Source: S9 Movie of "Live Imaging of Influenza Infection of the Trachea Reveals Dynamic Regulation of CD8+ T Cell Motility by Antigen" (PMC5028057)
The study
The authors set up the trachea of living, anaesthetised, ventilated mice as a site for intravital multiphoton microscopy, and measure how CD8+ T cells move there on different days of a primary influenza infection.

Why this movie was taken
It is one of a series of 3D animations, one per imaging day (days 6 to 10); this one is day 7 after infection. C57BL/6 mice received spleen cells from OT-I x GFP donors, whose CD8+ T cells recognise the OVA peptide SIINFEKL, then intranasal X31-OVA-I influenza virus carrying that peptide. Green: GFP+ OT-I CD8+ T cells. White/grey: second harmonic signal from the outer collagen sheath of the trachea. A single 3D volume in a gridded box is shown from changing angles, so apparent shifts can come from rotation of the view as well as from cell movement. Scale bar 100 µm. A colour bar labelled "Time" is at lower right; no clock is printed, and the frame interval is not stated.

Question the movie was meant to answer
Where in the depth of the tissue are the T cells relative to the outer collagen sheath, and how do they move on this day?

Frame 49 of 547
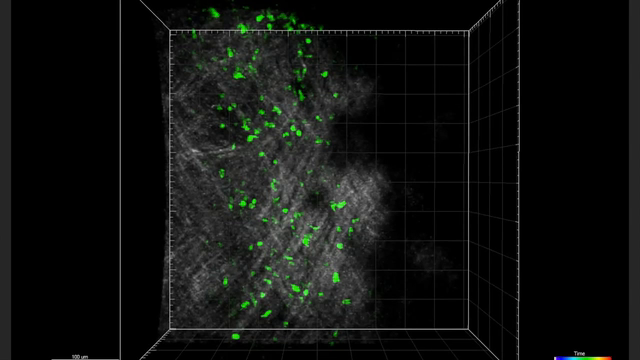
The mouse trachea is a tube of airway epithelium, where influenza mainly replicates, over a lamina propria with vessels, wrapped on the outside by collagen that gives a second harmonic signal without any label. CD8+ T cells are normally primed in draining lymph nodes, divide for several days, then leave the blood in the inflamed airway wall and crawl through it looking for infected cells. OT-I cells recognise SIINFEKL on MHC class I (H-2Kb), so a cell infected with this virus can stop them and trigger killing. The experiment asks how deep these cells lie beneath the sheath and how they move on day 7.

By this day the effector cells have already arrived in force: roughly a hundred or more GFP+ cells are scattered through the imaged wall, some alone and some in small groups. Many are rounded and others stretched or bent, a mix that suggests some are crawling and others paused, though one frame cannot show movement. The sheath forms a mesh of oblique bundles and fades along one side, probably where the curved wall leaves the imaged volume. Seen nearly face-on, cells and collagen overlap, so whether the T cells lie within the sheath or beneath it needs a side view.

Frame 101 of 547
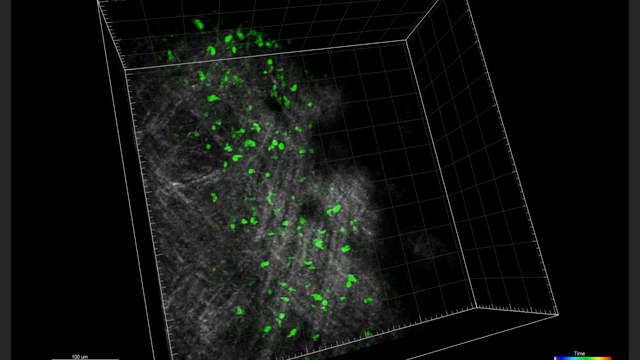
The T cells' behaviour cannot be read from this stretch. The OT-I cells keep the same neighbours and the same rounded, bent or stretched outlines as the volume turns, including the tight group in the middle of the wall and the small row further along the trachea. Effector CD8+ T cells in inflamed tissue often crawl several micrometres a minute and reshape as they go, so this is most likely one time point being rotated, and it should not be taken as cells arrested on infected targets.

The tilt does begin to address depth. The cells that seemed to fill a dark gap in the collagen now sit beside it, while the gap keeps its place among the surrounding bundles. That parallax means these cells and the sheath around the gap lie at different depths, so at least some of the earlier overlap was projection. They are probably in the wall beneath the sheath, but this view does not yet show which layer is deeper.

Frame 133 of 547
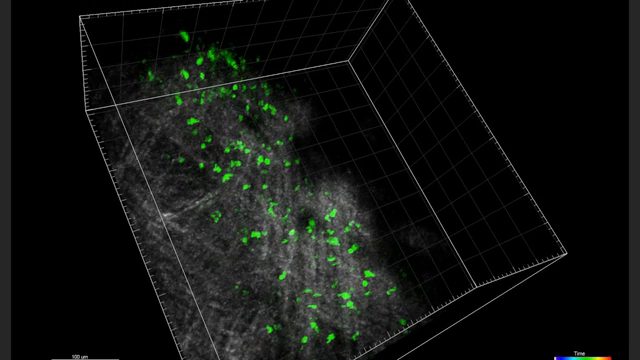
The OT-I cells appear to occupy a layer offset from much of the collagen. As the volume tilts, cells across the wall slide together relative to the fibres. Those beside the large collagen gap draw away from it, one neighbour now overlaps it, and the cells near the bright oblique bundle separate from it the same way. Independent crawling would scatter the directions, so this is parallax; the cells keep their neighbours and shapes, and motility is still unreadable.

At the far end of the imaged segment, the T cells now stand clear of the dense collagen as a curved band, with one cell further out. The band probably follows the curve of the tracheal wall, as expected for effectors spread through the lamina propria or epithelium. Which side faces the lumen is not shown, so my earlier "beneath the sheath" rests on anatomy. The box's perspective hints that the cells are nearer the viewer, which would fit that only if we are looking from the lumen side.

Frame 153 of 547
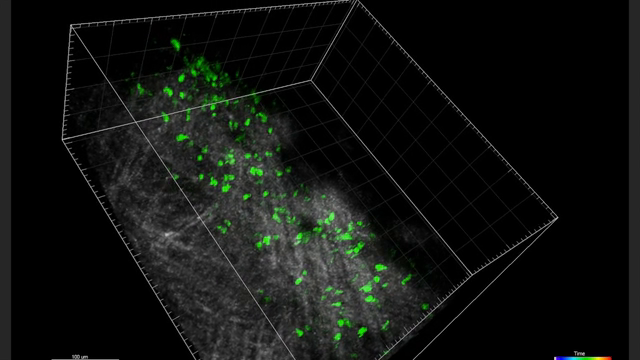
The OT-I cells increasingly separate from the outer collagen as a layer of their own, which suggests that on day 7 the effectors are mostly in the airway wall proper rather than embedded in the sheath. With further tilt, the small cluster beside the bright oblique bundle and the cells around the large gap move away from the local fibres in the same direction and by similar amounts. That direction leads from the collagen toward the open, near face of the box, strengthening the hint that we look from the lumen side, with T cells in the lamina propria or epithelium where infected cells would be found. The lumen itself remains unseen.

At the far end, the band of cells bunches up because it is seen more obliquely, not because more cells were recruited. The three-cell cluster and other groups keep their members and outlines, so this still looks like one time point, and crawling or arrest cannot be judged.

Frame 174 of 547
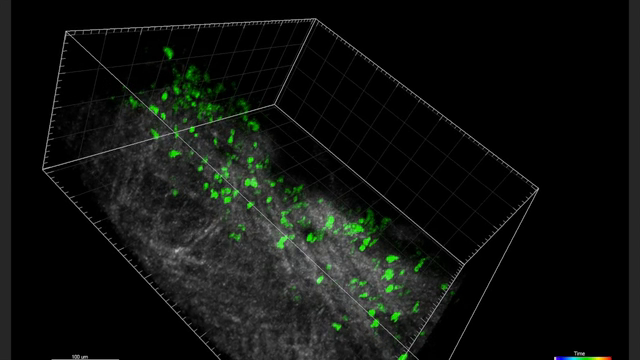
The OT-I effectors are holding the same arrangement in the wall, and the steeper view shows that their separation from the outer collagen varies from place to place. Along the far margin, a crowded group of T cells now projects past the edge of the dense collagen, as a layer offset in depth should. Cells beside the large gap stay close to it, so the clean separation I described there was overstated; some may lie near or among those fibres.

The T cells follow the thick collagen strip, while the broad flank beside it holds few, mostly the small cluster near the bright bundle and some dim cells. That could be patchy recruitment, perhaps around infected sites, or a curved wall carrying the T-cell layer out of the imaged depth there.

Several cells look longer along the depth axis, which is probably optical blur rather than polarised crawling. Groups keep their members, so motility remains unreadable.

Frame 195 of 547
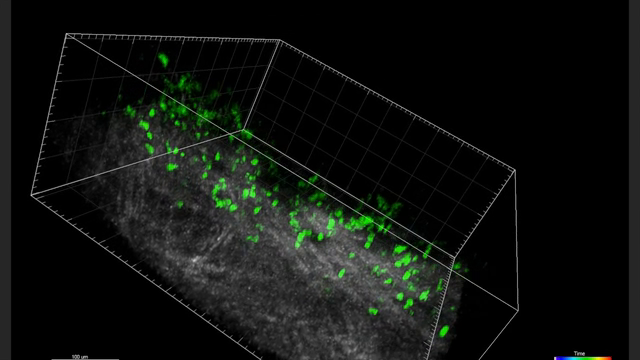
The T cells now resolve into a populated depth range rather than one thin sheet. Along the far margin, dim OT-I cells rise clear of the brighter group beside them and of the collagen edge, while cells over the thick fibrous strip still overlap it and those by the gap separate only slightly. Effectors therefore appear to reach from near the sheath well into the wall, as expected if they search from the lamina propria toward infected epithelium, though no epithelium is labelled.

The cells farthest from the sheath are also dim and streaky. If the objective looked through the sheath from outside, scattering would do this to the deepest, most lumenal cells, so dimness need not mean less GFP.

One bright cell at the near end outpaces its neighbours, but it glides steadily and keeps its shape, which fits a cell nearer the viewer rather than a fast crawler. Motility remains unreadable.

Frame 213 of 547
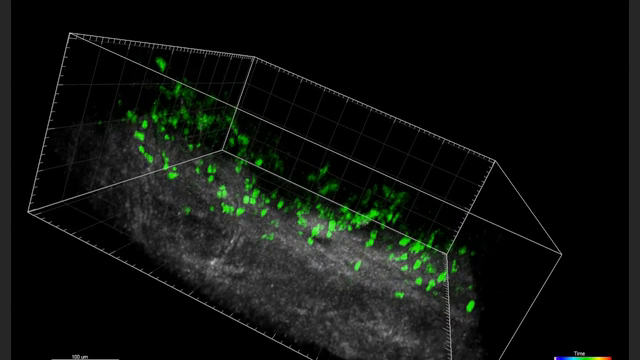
On day 7 the OT-I effectors appear spread through much of the airway wall, with many close to the sheath and a smaller population farther from it. As the view nears side-on, the brighter cells compress into a band along the collagen margin, while dimmer cells lift farther off it. The widening gap belongs to depth rather than migration, since the groups keep their members and the whole volume turns together.

The remote cells form separate patches, two along the middle stretch and a larger one at the far end, with few cells between them. T cells gathering around foci of infected epithelium could produce this, but virus and epithelium are unlabelled. Cartilage or uneven scattering could equally hide deep cells between the patches.

The dim cells are smeared along the depth axis, so their distance from the sheath is only approximate and their shapes say little about crawling. Motility remains unreadable.

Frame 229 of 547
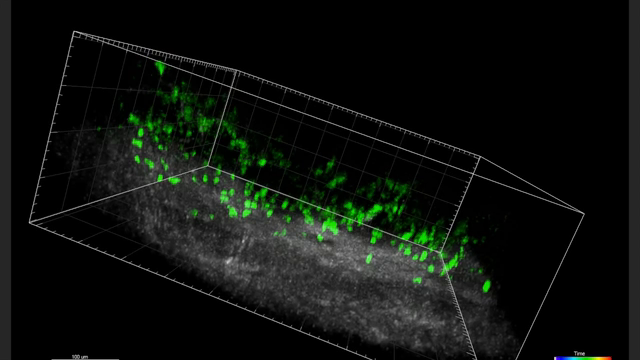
The OT-I effectors lie almost entirely on one side of the outer collagen on day 7, as expected for T cells that have entered the airway wall. As the sheath turns further edge-on, cells that overlapped its flank draw in toward the populated margin, including the loose group at the near end, and almost none emerge on the opposite side. A few still project onto the collagen and may lie in or against it.

Within the wall, the depth distribution differs from place to place. At the far end, T cells form a nearly continuous column from the sheath to the most remote cell. Along the middle, dim patches stand off from the bright band, one across a sparsely occupied zone. T cells on both sides of a cartilage ring could produce that spacing, but cartilage is unlabelled and deep signal is probably lost unevenly.

Groups keep their members and shift smoothly with the volume, so crawling still cannot be judged.

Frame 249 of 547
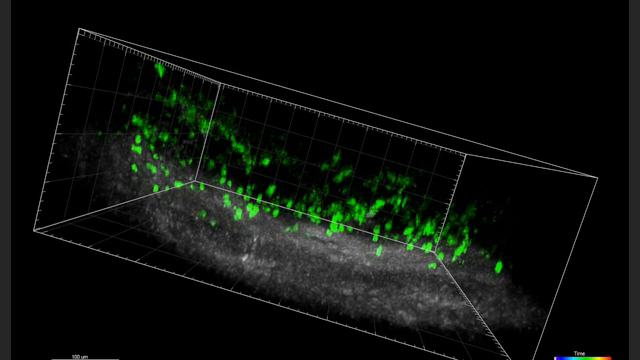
The OT-I effectors keep to one face of the outer collagen, and the more side-on view strengthens that reading. T cells that projected onto the sheath at the near end, including the isolated bright one, draw closer to the populated margin as the collagen narrows, so part of their apparent overlap was the oblique view. A few still lie over fibres, probably against or within the sheath's inner surface. At the far end, the collagen seems to bend toward the T-cell side; if that is the tube's curvature, the effectors occupy its concave, lumenal side.

Within the T-cell layer, one short, pale structure stays beside the same elongated GFP+ cells throughout the turn. It could be a collagen bundle in the lamina propria or an autofluorescent cell such as a macrophage, so its contact with T cells cannot be called an interaction.

The dim patches still stand off from the bright band, and neighbours stay together, so motility remains unreadable.

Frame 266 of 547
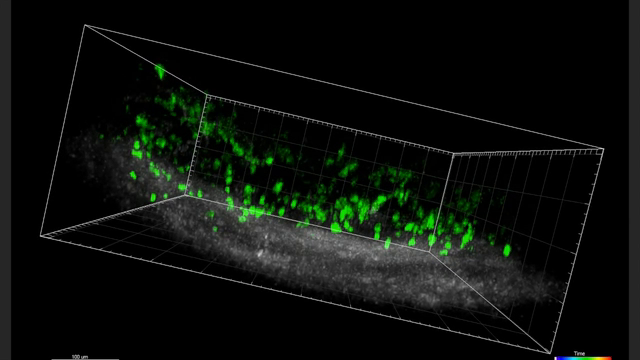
The OT-I effectors remain on one face of the outer collagen on day 7, and the sheath's shape now gives better support for that face being the lumenal one. Seen closer to edge-on, the collagen bows, rising toward the T-cell side at both ends, so the effectors probably occupy the concave side of the tracheal wall. If this bow is the tube's circumference, the long side of the volume may run partly around the trachea, so my earlier descriptions of positions "along" it were assumptions.

A small pair of T cells that lay over the collagen at the near end now draws back to its margin, while two cells toward the far end still overlap fibres and remain candidates for sitting in or against the sheath. The dim patches lie several tens of micrometres farther in, though blur and curvature make that approximate.

Neighbours and shapes persist, so crawling or arrest still cannot be read.

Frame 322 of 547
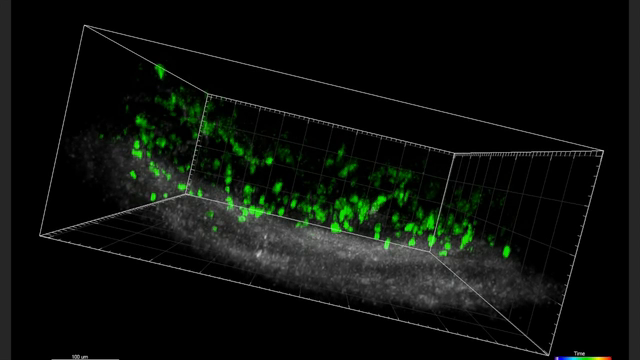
The OT-I effectors show no displacement here, and this is the best test of that so far: the view tips slightly further edge-on, then swings back to almost the angle it had at the start, so the cells can be compared without parallax. The isolated bright T cell at the near end, the crowded band against the sheath and the dim patches farther in all return to the same places with the same outlines. Even the fine grain of the collagen signal looks unchanged. T cells arrested on infected targets would still tend to change outline, and repeated imaging would renew the noise, so this is almost certainly one stored time point rather than immobile cells.

The depth picture holds. At the steepest tilt the effectors stay on the probable lumenal face of the sheath, with those nearest it still meeting its margin, so contact with the outer collagen remains possible for a few.

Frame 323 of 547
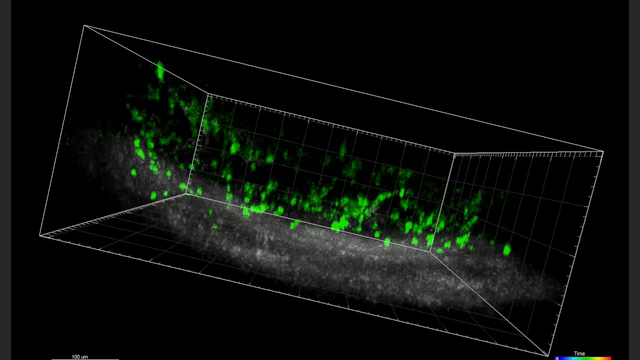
The stored time point has now given way to another, and the OT-I effectors prove to be moving or reshaping rather than frozen. The viewing angle barely changes, yet many cells differ in outline or position, and the collagen grain is renewed too. This supports the earlier reading that the stillness came from a single time point.

Behaviour is mixed. The isolated bright T cell at the near end and several cells against the sheath hold their places, whereas others in the crowded band seem displaced by about a cell diameter or regrouped. Beside the persistent pale structure, GFP+ cells now form a more continuous curved string, perhaps crawling along a fibre or vessel. Stationary cells may be engaging infected targets, but pausing would look the same. The elapsed time is unknown and cells are crowded, so neither speed nor every cell's identity can be recovered.

The effectors still occupy the same side of the sheath, so this step shows local rearrangement without a shift in depth.

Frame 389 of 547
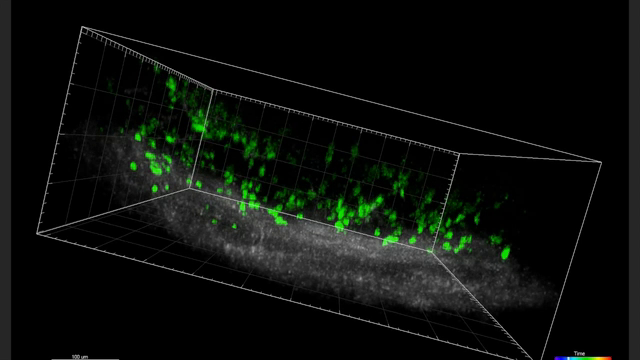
The OT-I effectors are actively rearranging within the airway wall while staying, as a population, on the probable lumenal side of the sheath. At first the cells keep their outlines as the view turns slightly. Then, over several time points, many change shape or position, too irregularly for rotation alone. T cells along the collagen margin regroup into a short row and then an elongated streak, and those at the far end gather into a tighter cluster, as crawling effectors might while searching the same tissue.

The curved string beside the pale structure breaks into separate cells, weakening my suggestion that they were following a fibre or vessel. The isolated bright cell at the near end barely moves, so slow or arrested cells coexist with mobile ones.

Over the sheath's flank, one small GFP+ object holds its place throughout and a second becomes visible beside it and stays, perhaps within the collagen. The most remote bright cell fades or leaves its place, possibly by moving or through uneven deep signal. Speeds remain unmeasurable without the frame interval.

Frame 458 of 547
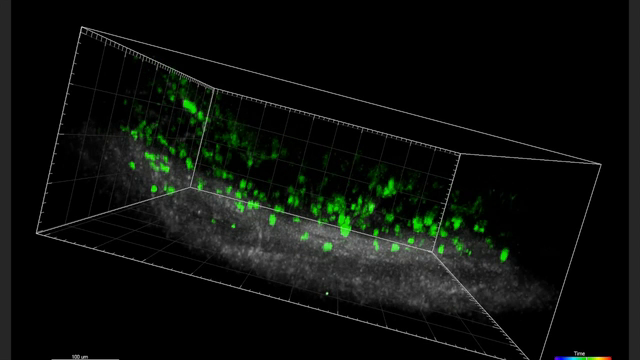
The OT-I effectors are crawling in the airway wall, and one can now be followed for a stretch. With the viewing angle fixed and the sheath holding its place, this is cell movement rather than rotation or drift. A T cell from the streak at the collagen margin breaks away and advances stepwise toward the near end over the sheath's flank, by roughly 60–70 µm or several cell diameters, with a second following. They may be patrolling along the sheath's inner face; this oblique view cannot show whether they entered the collagen.

Others barely move: the isolated bright cell at the near end and the two small cells over the flank keep their places, while a crowded group persists mid-wall as its outline changes. They could be engaging infected targets or merely confined; antigen is unlabelled.

Farthest from the sheath, one bright cell or pair strengthens at the far end and shifts by about two cell diameters. The dim mid-stretch patches first brighten, then fade below where they began. Cells moving through the deep layer could cause that rise and fall, but so could unstable deep signal, so I would not infer emigration. Most effectors still stay on the probable lumenal side.

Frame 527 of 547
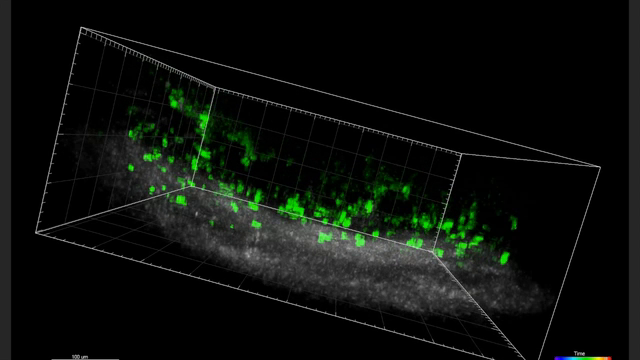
The OT-I effectors keep crawling in different directions, so the search looks individual rather than a collective flow. The smaller of the two cells over the sheath's flank can be followed throughout: it travels toward the far end along the collagen by several cell diameters, in uneven steps, while the view stays nearly fixed. Its larger neighbour instead shifts toward the near end and is lost among cells at the margin. Uneven steps could reflect pauses to probe the tissue, or obstruction by matrix.

The isolated bright cell and the two small objects over the flank still hold their places. Those two are smaller than the crawlers and unchanging, so they may be cell fragments rather than arrested T cells.

Beside the crowded mid-wall group, more cells gather at the margin, by crawling or overlap. At the far end, the deep bright cells shift toward the sheath in this view and merge into a larger cluster, which then breaks up. T cells converging briefly on an antigen-bearing cell could do this, but so could overlap in projection. The deep mid-stretch signal strengthens, drops sharply and recovers before ending as a compact streak, so its earlier fading was not lasting cell loss. The population remains on the probable lumenal side.

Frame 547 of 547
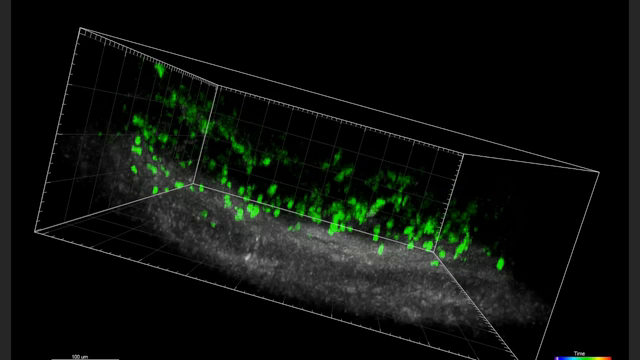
The OT-I effectors are still crawling individually along the probable lumenal side of the sheath, shifting at each of two new time points and standing still while one is held on display. The T cell travelling over the flank keeps going toward the far end and draws back to the margin. Mid-wall, two of three neighbouring cells lying over the collagen move the same way by two to three cell diameters, while the third stays. The isolated bright cell at the near end and the two small flank objects keep their places through both steps, so slow and mobile cells coexist to the end of the series.

The last frame is not a later moment. Its T cells and collagen repeat the volume seen during the rotation, and the marker on the time bar jumps back to the start, so the movie has returned to its first time point. The extra deep cells, the curved string and the changed flank objects there are neither recruitment nor movement.

Overall, day-7 effectors search mostly inside the outer collagen, some close against it, with uneven motility.

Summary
After priming, effector CD8+ T cells leave the blood in the infected airway wall and crawl through it, seeking cells that present viral peptide. By day 7 roughly a hundred or more OT-I cells occupy this tracheal segment. Frames 49–322 rotate one time point. Face-on (frame 49), T cells and collagen overlap; by frames 174–249 the T cells separate onto one face of the sheath. Brighter cells line its margin and dimmer patches lie tens of micrometres away or more.

At frame 323 the series begins to advance, and about 30 time points are shown in all. Through frame 546, cells change shape, regroup and crawl individually in different directions, some by 60 µm or more, while others barely move. Frame 547 returns to the first time point, matching frame 253 almost exactly, so its apparent surge of deep cells is not recruitment.

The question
Partly answered. Depth is fairly clear: frames 249 and 323 show most T cells on one face of the outer collagen, from its margin to well inside the wall. That face is probably lumenal, because the label is the outer sheath and it bows around the T cells. A companion day-7 volume agrees, with vessels between the sheath and most T cells. The lumen is unseen here. A few cells overlap fibres and may lie against or within them.

Movement is answered qualitatively. Frames 323–546 show mixed motility without collective flow. In the companion face-on movie of this field, cells that could be linked typically shift about 3–4 µm per time point, which favours slow cells. Without a frame interval, speed and arrest times cannot be given, and frames 49–322 and 547 add no movement evidence.

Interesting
1. Deep T-cell signal fluctuates but shows no net loss: it peaks around frame 410, dips around frames 451 and 485, and by frame 541 is close to its first value. At the far end, deep cells gather into a large cluster around frames 479–490 and then break up. Cells may move through this layer or converge on antigen, but unstable deep signal or overlap could contribute. Confidence in no net loss is moderate, in convergence low. Test with a stable deep reference signal and labelled infected cells.

2. Mobile and nearly stationary cells coexist: about ten, including a bright one at the near end, stay within about a cell diameter or two through the series, part of it slow tissue drift. Stationary cells may engage antigen, be confined or be unhealthy. Blocking SIINFEKL–H2-Kb unexpectedly slowed day-7 cells in later work, which also cites an earlier speeding effect (PMC7444504), so antigen's role is not simply to stop them. Confidence in the mixture is high, in its cause low. Test with reporter virus, a calcium or Nur77 reporter, and virus lacking SIINFEKL.

3. A pale structure persists among GFP+ cells inside the sheath (frames 249, 323, 547, the first and last being the same time point). It could be inner collagen, with T cells using it as a path, or an autofluorescent macrophage. The string beside it breaks up, which argues against a fixed path. Confidence in an association is low. Test with spectral imaging, vessel and macrophage labels, and comparison with randomised cell positions.

